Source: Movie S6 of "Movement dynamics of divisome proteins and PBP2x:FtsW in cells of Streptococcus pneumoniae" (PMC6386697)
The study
The authors tag cell division and peptidoglycan synthesis proteins in this ovoid bacterium and film live cells by TIRF microscopy, which lights only a 100-150 nm slice, to compare how the proteins are placed and how they behave.

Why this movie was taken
It looks at a protein that works with FtsZ, the tubulin-like division protein. The cells (probably strain IU14117, an unencapsulated D39 derivative, no drug treatment) express EzrA fused to mNeonGreen; EzrA is a regulator of FtsZ assembly. Single greyscale panel of a group of cells on an agarose pad; white is the tagged protein, and cell outlines are not shown. One frame per second, 0 to 180 s, clock printed. The white line is a scale bar; its length is not printed.

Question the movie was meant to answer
Where in the cells is the tagged protein, and does its signal move or change over three minutes?

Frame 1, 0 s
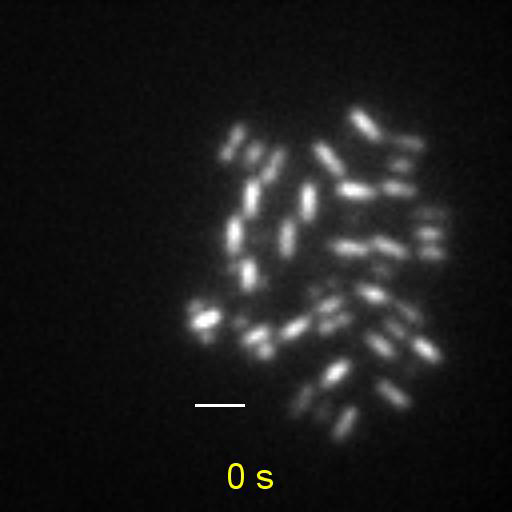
Each pneumococcus divides by building wall at a ring around its middle. FtsZ, a tubulin-like protein, polymerises there into short membrane-attached filaments that, in other work, treadmill: they gain subunits at one end and lose them at the other. EzrA, a membrane-anchored protein that binds FtsZ and regulates its assembly, is the likely tagged protein here. The experiment asks whether it stays put in the ring or shifts along with the filaments over three minutes.

At the start, EzrA is concentrated in division rings in nearly every visible cell, with little signal elsewhere. Because TIRF lights only the membrane against the coverslip, each hoop appears as a short bar, presumably lying across its cell's long axis. Some rings are bright and even, while others are faint or split into two lobes, suggesting uneven EzrA density or poorer contact with the illuminated slice.

Several bars lie parallel in closely spaced sets, as in the stack at one edge of the group, where they sit about 0.4 µm apart if the scale bar is 1 µm. In other work, EzrA and FtsZ form nascent rings beside the septum that move toward the daughters' future equators (PMC8687745). The middle bar is therefore probably the septum and the outer ones nascent or young equatorial rings, although without outlines they could be neighbouring cells. The group seems to be an unsynchronised, dividing population. A single frame cannot show movement.

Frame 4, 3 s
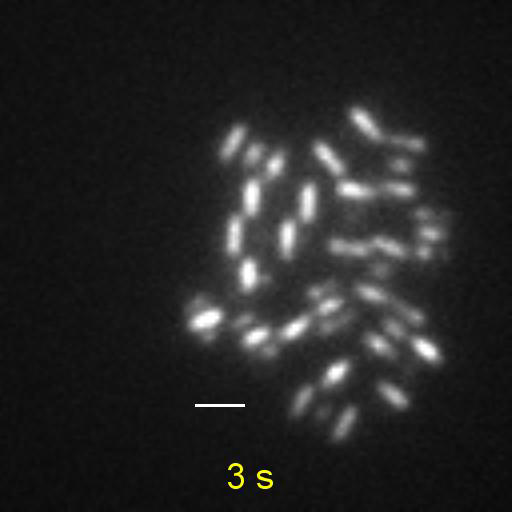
EzrA's distribution along the rings is already shifting within three seconds, while the rings themselves stay where they are. At the group's outer edge, a ring that began as two lobes has filled into an even bar, while a near neighbour has drawn its signal into a shorter, brighter patch over successive seconds. Such changes within single rings fit EzrA riding on FtsZ filaments that gain subunits at one end and lose them at the other, though EzrA binding and release could look similar.

The clearest changes are in dim bands. In one parallel set, the faint signal on one side of a brighter ring strengthens as the band on the other side fades, while the ring between them changes little. These may be young rings with few filaments, where each gain or loss shows, whereas overlapping filaments would mask turnover in mature rings. Slight cell tilt in the thin TIRF slice could contribute, and three seconds is too short to establish steady directional movement.

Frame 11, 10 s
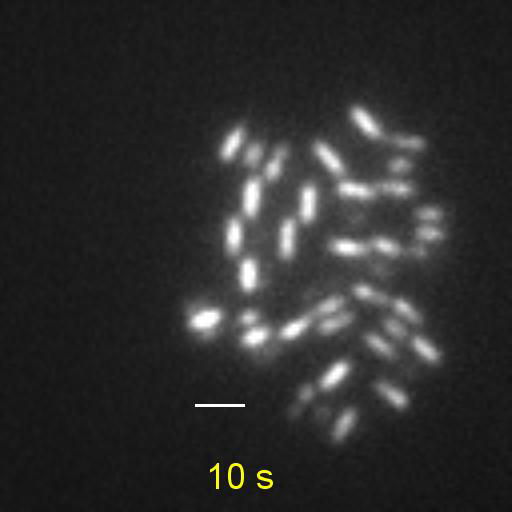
EzrA keeps redistributing within rings whose positions hold, and some changes now build over several seconds rather than flickering. In one mid-group ring, a dim, fairly even band gains EzrA step by step until much of it gathers in a bright patch, while a ring at the lower edge thins and breaks up. Because rings brighten and fade side by side, bleaching alone cannot explain this. FtsZ filaments in pneumococcus treadmill at roughly 30 nm/s in other work, so about 0.2 µm in this interval, enough to reshape a ring if EzrA travels with them.

Faint bands flanking brighter rings change most. In three sets one flank strengthens as the other fades, and the favoured side differs between sets, which argues against whole-field drift but not against individual cells tilting. In the right-edge stack, the upper flank's brightest patch also shifts by nearly 0.2 µm along its band, an early hint of directed travel. These are probably young, sparsely filled rings. The central rings between them change by only a few per cent, which supports the earlier contrast with mature rings.

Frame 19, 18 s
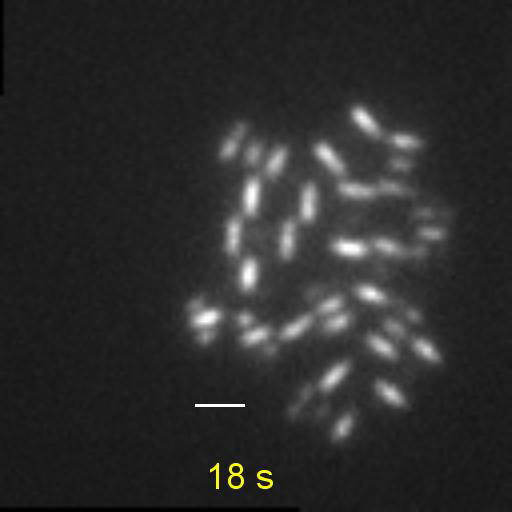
EzrA continues to turn over within rings that keep their places relative to one another, and several changes now have a direction. In the lower part of the group, one ring starts with EzrA gathered toward one end, then fills along its length and ends with a bright central patch. Its neighbour loses signal until only a faint patch remains at its far end. FtsZ filaments growing at one end and shrinking at the other, with EzrA attached, would produce both patterns. So would filaments carrying EzrA around the hoop into or out of the TIRF slice.

The bright cell at the group's outer edge keeps EzrA on both sides of its central ring, and these patches stand out more clearly as the central ring dims. They are probably nascent rings. Tilt should favour one side, so it explains the paired patches poorly, though sharper focus could contribute.

The ring at the upper-left corner dims and keeps its brightest EzrA toward one end, while another near the top right fills in. Many rings look dimmer in the final second, so that shared dip probably reflects imaging rather than EzrA release.

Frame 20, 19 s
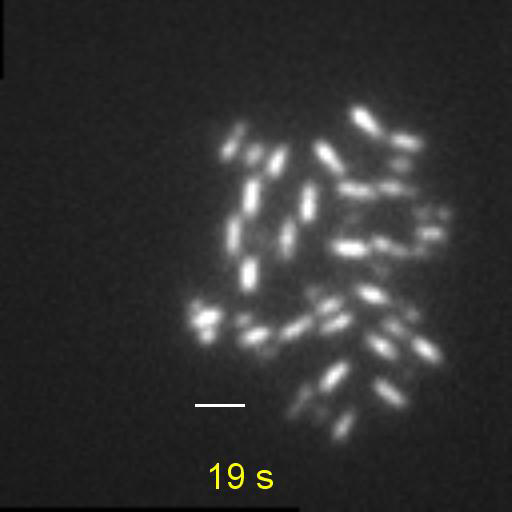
EzrA's overall arrangement barely changes in this second. Most rings across the group brighten together without moving, which supports reading the dip at 18 s as an imaging effect, since many independent cells would not release and rebind EzrA in step.

Against that shared rise, a few local differences stand out. Beside the bright mid-group ring, a neighbouring band goes from one main patch with a faint tail to a more drawn-out, two-part band. In the cell at the group's outer edge, EzrA stays on both sides of the central ring and the lower flank strengthens, while a small flanking patch in the next cell stays dim or fades.

At about 30 nm/s in other work, treadmilling would shift a filament end by far less than the optical resolution in one second. These differences are therefore more likely rapid EzrA exchange, slight cell tilt or focus flicker, and do not count as directional movement unless they persist.

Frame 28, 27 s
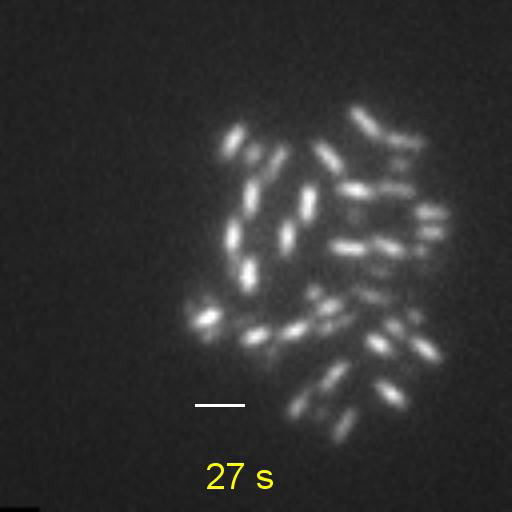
EzrA keeps turning over in rings that hold their positions, and eight seconds is long enough for whole segments to empty or fill. The ring just below the right-hand middle of the group loses most of its EzrA in steps, ending as a faint thin band, and one in the upper-left trio shrinks to a short patch with a tail, then a thin line. Meanwhile the ring at the far end of that trio fills from an uneven band into a bright bar, and a two-lobed band at the right edge becomes continuous. Nearby gains and losses argue against bleaching or focus as the sole cause. FtsZ filaments carrying EzrA along or out of the illuminated slice would fit, as would EzrA exchange.

The drawn-out, two-part band noted at 19 s has gathered into one compact bar, so that split did not last. In the outer-edge cell both flanks fade while the central ring persists, suggesting less stable EzrA assemblies there, although reduced membrane contact could contribute.

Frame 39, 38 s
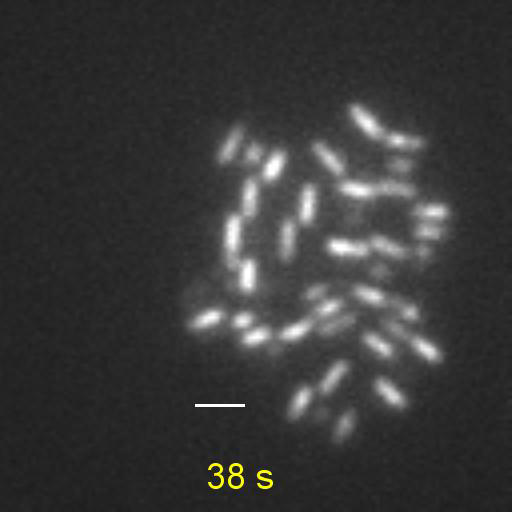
EzrA returns to rings that had emptied, so the losses seen at 27 s were reversible turnover rather than rings disassembling or bleaching. The ring just below the right-hand middle stays faint until about 32 s and gathers EzrA toward one end by 36 s; by 38 s its brightest patch lies mid-ring. In the upper-left trio, the thin line becomes a compact bright bar as the bright end ring dims to an even band; these opposite changes argue against a shared focus shift.

At 30 nm/s, a treadmilling filament would cover about 0.3 µm in 11 s, so a passing cluster of FtsZ filaments carrying EzrA could produce many of these changes. The next ring along fits this: from about 30 s a weak EzrA patch near its far end creeps along the band at roughly 20 nm/s. The shift between 36 and 38 s covers about 0.2 µm, however, too far for one filament, and two patches coexist at 37 s. Several filaments or fresh EzrA binding are therefore likely as well.

Flanking sites remain changeable. One beside the lower-left ring builds from a trace to a distinct patch from about 31 s, while the outer-edge cell's flanks have nearly gone only now.

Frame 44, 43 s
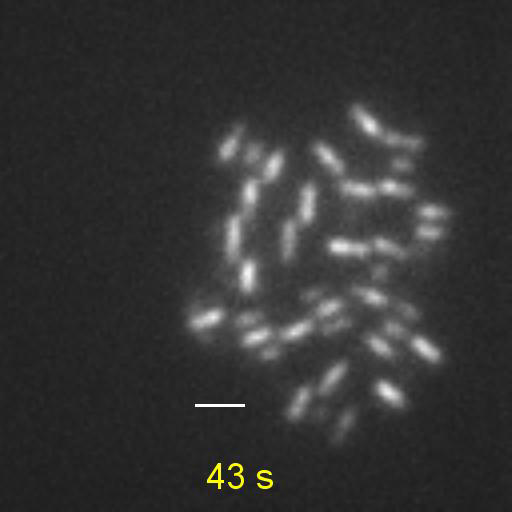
EzrA flickers back only weakly at the flanks of the outer-edge cell. Faint signal appears beside the persistent central ring from about 40 s, but the lower trace peaks at 42 s and falls again within a second, so this is too brief to show that either flanking assembly has reformed. In the lower-left set, the compact upper flank spreads into a fainter band as the lower one builds into a distinct patch, a seesaw that cell tilt could also produce.

Larger rings also redistribute EzrA locally. In the end-to-end pair right of the group's upper middle, one ring loses EzrA from its far end by 39-40 s, then gains a bright patch at the end facing its neighbour by 42-43 s, while the neighbour dims little more than the group does. At about 30 nm/s, treadmilling covers only about 0.1 µm in those three seconds, less than the optical resolution. Movement of a single filament end therefore probably cannot explain this gain; fresh EzrA binding or several FtsZ filaments growing at once could.

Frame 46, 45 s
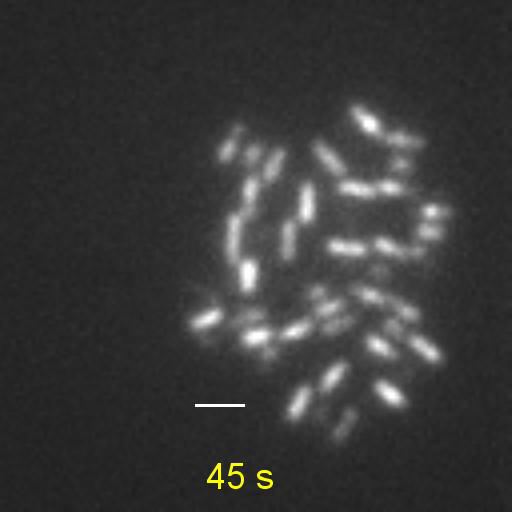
EzrA's turnover continues at fixed sites, clearest in weak assemblies beside brighter rings. In the lower-right set, a faint band strengthens at both one-second steps into a distinct short bar, while the ring beside it changes little. Beyond the bright mid-group pair, a faint patch similarly builds near the far end of the second ring. Both gain more than the group, which also brightens slightly. The first ring of that pair loses its bright end and becomes more even, suggesting redistribution along the hoop.

At about 30 nm/s, treadmilling would advance a filament end only 60 nm in two seconds, so these gains more likely reflect EzrA binding or several FtsZ filaments growing together, although a change in membrane contact could contribute.

The lower-left set does not test the seesaw reading: its lower flank stays level and its upper flank rises only as much as the group, while the central ring gains somewhat more. Two seconds cannot establish a trend there.

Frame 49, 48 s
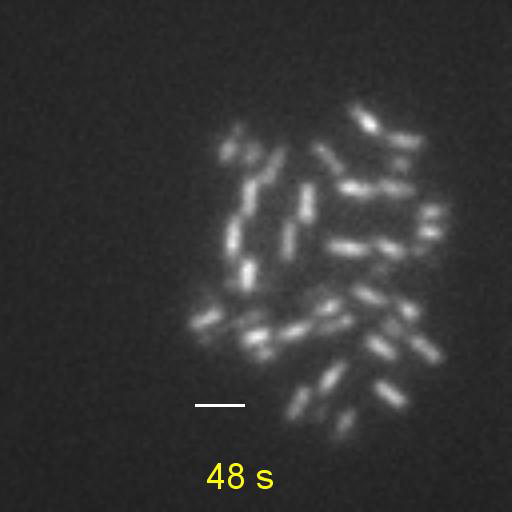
EzrA keeps rearranging within fixed rings, gathering in some while spreading out in others. In the left-hand column, one long, even ring concentrates its EzrA into a shorter bright bar by 47 s, as the ring above goes from a patch with a tail to a more even bar. In the pair right of the upper middle, the second ring does the reverse, its compact patch spreading into a dimmer band. These opposite changes fit local turnover of FtsZ filaments carrying EzrA, whereas the overall dimming is probably bleaching or focus.

Flanking sites again change fastest. In the set below the group's middle, one flank loses its patch within about a second, while the opposite flank starts to brighten at one end only by 48 s. That lag argues against simple tilt, but does not exclude it. The lower-left set's lower flank strengthens slightly as the group dims.

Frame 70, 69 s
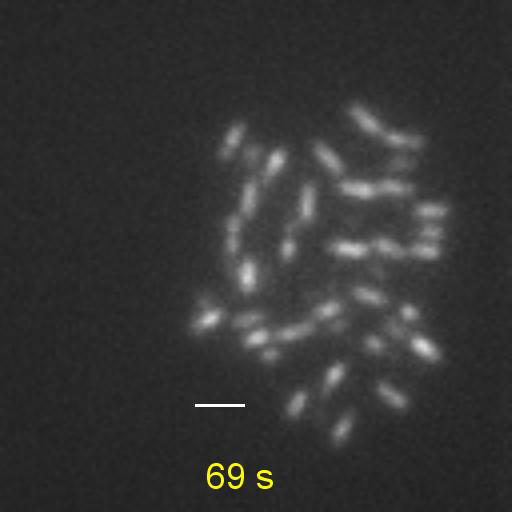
EzrA builds up at a flanking site into a sustained assembly, while other rings thin or break up. In the right-edge stack, the lower band grows from a trace at 48 s to a distinct bar by 62 s and persists. The upper flank weakens near 58 s but is a full bar again by 62 s, and the ring between them ends dimmer. Tilt could explain the brief seesaw, but less well the later strength of both flanks. A possible reading is that FtsZ and EzrA are consolidating in nascent rings, though 21 s cannot show lasting transfer from septum to daughters.

EzrA also travels along a flank. In the lower-left set, the lower flank's compact patch slides by about 0.2 µm between 62 and 68 s while the central ring stays put. That is about 30 nm/s, the speed of treadmilling FtsZ, and of EzrA with it, in other work (PMC8687745).

In the left-hand column, the bright, even ring thins around 62 s and splits into two lobes by 66 s. At lower right, one ring fades to a short patch after 58 s as its neighbour strengthens. Treadmilling over 21 s could open such regional gaps, though EzrA exchange also fits. The slight overall dimming at 69 s is probably imaging.

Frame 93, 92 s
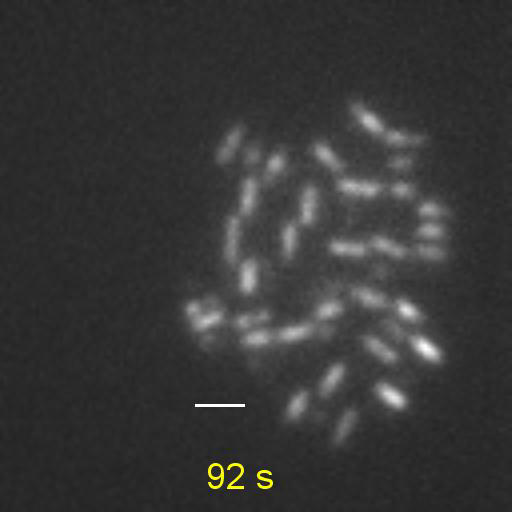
EzrA now travels visibly along one flank. In the set below the group's middle, a faint patch near one end of the lower flank slides along the band from about 77 s, covering nearly 0.3 µm by 92 s while the central ring beside it stays put. Its speed, about 20 nm/s along the flattened arc, is close to FtsZ treadmilling, so the patch is probably a moving cluster of FtsZ filaments carrying EzrA.

Other rings thin and refill in place. The left-hand column's two-lobed ring fills into a continuous bar by 77 s, then thins by 92 s, so its gap was not the start of disassembly. The lower ring of the inner pair fills by 73 s, thins markedly by 84 s and partly recovers. At lower right, the faded ring returns as a full bar, so that loss was also reversible.

The right-edge stack weakens my earlier consolidation reading: its lower flank fades by 80-84 s and only partly recovers, while the upper one dims later and the middle ring becomes relatively stronger. A faint site beside the left column's lowest ring brightens briefly around 73-77 s. These flanks probably hold sparse EzrA assemblies, although changing membrane contact remains possible.

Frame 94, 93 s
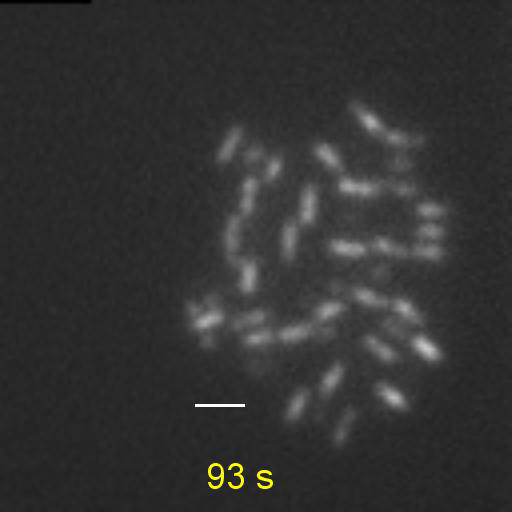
EzrA's ring pattern is essentially unchanged over this second. Most rings dim together while keeping their places, and the frame's blank edge suggests it was realigned after a small stage shift. The shared loss is therefore probably a focus change rather than coordinated EzrA release, since separate cells would not empty their rings in step.

A few differences stand out against that dip. In the pair right of the upper middle, the second ring loses much of its compact patch while its neighbour stays clear. In the right-edge stack, the lower flank holds its EzrA as the two bands above weaken. The outer-edge cell keeps its central ring as its upper flank fades.

Treadmilling at about 30 nm/s would be invisible over one second, so these differences could reflect rapid EzrA exchange in sparse assemblies or uneven membrane contact after the shift. One second cannot show directional movement.

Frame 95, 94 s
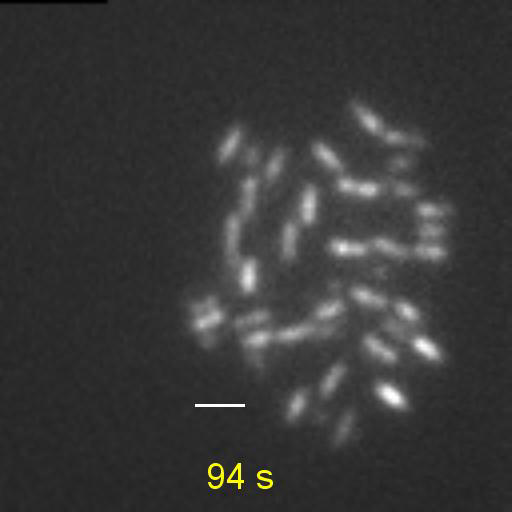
EzrA stays in the same rings, and most brighten together within this second. That recovery supports reading the 93 s dip as a focus change, since separate cells would not rebind EzrA in step. The outer-edge cell's upper flank returns as a two-lobed patch, so its fading at 93 s was probably part of the same dip rather than local loss.

Against the shared rise, EzrA's distribution within some rings differs. The bright mid-group ring is now strongest near one end, while its neighbour's patch spreads into a more even band. In the upper-left trio, a compact patch also lengthens into a fainter bar. Treadmilling at about 30 nm/s could not visibly produce these changes in one second, so rapid EzrA exchange or uneven refocusing is likelier. The right-edge stack's lower flank stays clear, but two seconds do not establish a lasting gain.

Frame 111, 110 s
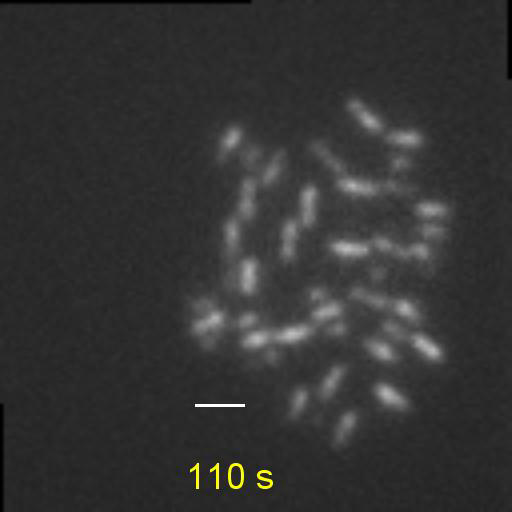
EzrA patches slide along the flanks while the central rings beside them stay put. In the right-edge stack, the lower flank's patch crosses about 0.3 µm between about 99 and 110 s, at close to 30 nm/s. Below the group's middle, both flanks carry a moving patch: the lower one runs back along its band from about 100 s, while the upper one moves the opposite way from about 105 s. Drift, tilt or rolling of the cell should carry both flanks the same way, so opposite travel points to separate FtsZ filament clusters, with EzrA attached, treadmilling in opposite directions around two nascent rings.

Other rings gain or lose EzrA. The ring above the pair right of the upper middle dims sharply between 97 and 99 s and stays a faint, thin band to 110 s. Treadmilling covers under 0.1 µm in those two seconds, so EzrA release or simultaneous shortening of several filaments probably contributes. The ring just below the right-hand middle thins more slowly, repeating its earlier loss, while the ring at the top right fills from a patch with a tail into a full bar.

In the lower-left set, the upper flank condenses by 102 s into a patch brighter than its central ring, then shrinks to a small spot by 110 s. Slight overall dimming at 110 s is probably imaging.

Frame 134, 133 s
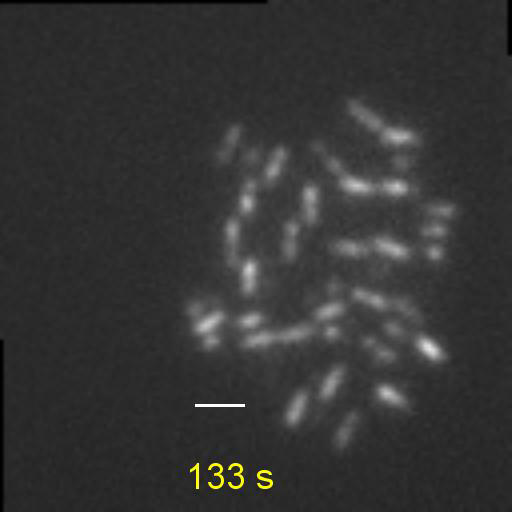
EzrA patches keep travelling along sparse rings, while other rings refill or drain. In the set below the group's middle, the upper flank's patch reaches the end of its band by about 120 s and disappears. A new patch then appears at the far end of the lower flank and moves about 0.3 µm along it between 124 and 131 s, at roughly 40 nm/s, as the central ring holds still. Patches entering at one end and leaving at the other are what treadmilling filaments would show as they pass through the illuminated arc.

In the pair right of the upper middle, the second ring goes from almost nothing at 110 s to a small patch near one end by 118 s and a bright bar by 133 s. In the bright mid-group pair, the first ring thins to a faint line by 129 s and partly recovers, as the second fills into a strong bar by 133 s. These fit passing filaments, though EzrA exchange could contribute.

The ring just below the right-hand middle regains EzrA toward one end within four seconds, so its thinning was again reversible. The ring above the upper pair remains thin, a longer depletion. In the leftmost cell, the upper flank peaks near 122 s, then weakens as a compact lower patch becomes clear. Tilt could contribute there.

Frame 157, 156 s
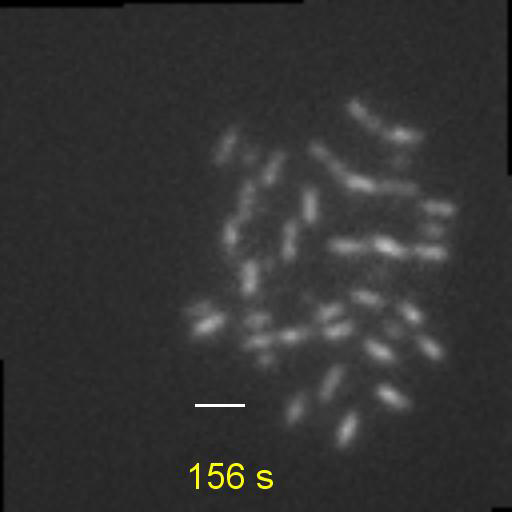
EzrA builds at several flanking sites, and one patch travels the length of its band. In the right-edge stack, the lower flank grows from a small patch into a full bar by 152 s, the upper flank recovers by 156 s, and the middle ring fades. Tilt should favour one side, so this partly revives a shift of EzrA into nascent rings, although earlier gains there reversed.

Below the group's middle, a patch in the upper flank slides about 0.3 µm between 138 and 152 s, at about 20 nm/s, and disappears as it reaches the end of the band. Meanwhile the opposite flank loses its compact patch, fills again from its far end from about 145 s, and becomes a bright bar by 156 s. Simple tilt would not move a patch along a ring, so this apparent seesaw is better read as separate FtsZ filament clusters carrying EzrA through each flank.

Other gains and losses reverse. The ring above the upper pair regains EzrA by about 148-152 s, so its long depletion was not disassembly. The second ring of that pair spreads from a bright bar into a faint band, and the leftmost cell loses its lower patch. At lower right, one ring brightens largely in the last four seconds, mainly near one end, so EzrA binding or several filaments probably add to any travel.

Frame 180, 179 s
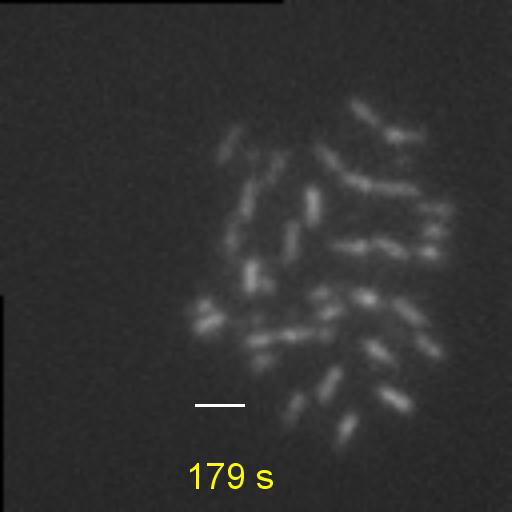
EzrA's gains at flanking sites reverse again, and some losses now show a direction. In the lower-left set, the upper flank's patch slides about 0.2 µm along its band from about 156 s, outshines its central ring at 160-164 s, then fades within about four seconds while the central ring holds its place. Filaments running out of the illuminated arc could account for part of that loss; EzrA release or the group's dip at 168 s may add to it. In the top-right ring, a patch crosses about 0.3 µm between 168 and 179 s, near 30 nm/s.

In the right-edge stack, both flanks lose their full bars as the middle ring regains a patch by 171-179 s, so the shift toward nascent rings that I partly revived at 156 s does not hold. Below the group's middle, EzrA returns to the upper flank from 164 s as the lower one weakens.

The flanking bands have also moved slowly outward. The right-edge stack's outer bands, about 0.74 µm apart at the start, are now about 0.87 µm apart, and the sets below the middle and at lower left widen by smaller amounts. This fits nascent rings moving toward daughter equators as wall is inserted between them. Over three minutes, EzrA thus stays in slowly separating rings, and its patches travel along the sparse ones at speeds that fit treadmilling FtsZ.

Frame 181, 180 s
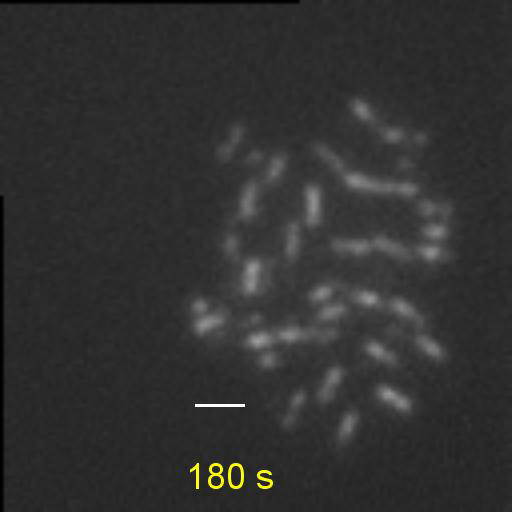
EzrA stays in the same rings in this final second, and the group's overall signal hardly changes. The blank edge shifts slightly, so small differences in alignment or focus could contribute to local changes.

A few local differences stand out. The small flanking patch beside the left column's lowest ring nearly disappears while the ring itself stays strong. Below the group's middle, the upper flank strengthens clearly, while its central ring does not. A ring toward the right side goes from an even bar to a patch near one end with a tail. Treadmilling at about 30 nm/s could not visibly produce these changes in one second, so rapid EzrA exchange or uneven membrane contact is likelier, and no later frame tests whether they last.

The movie therefore ends with EzrA still at division sites and no lasting transfer from septa to flanks. Its patches have repeatedly travelled along sparse flanking rings at about 20-30 nm/s, in either direction, which supports EzrA moving with treadmilling FtsZ filaments; in dense central rings no such travel can be resolved.

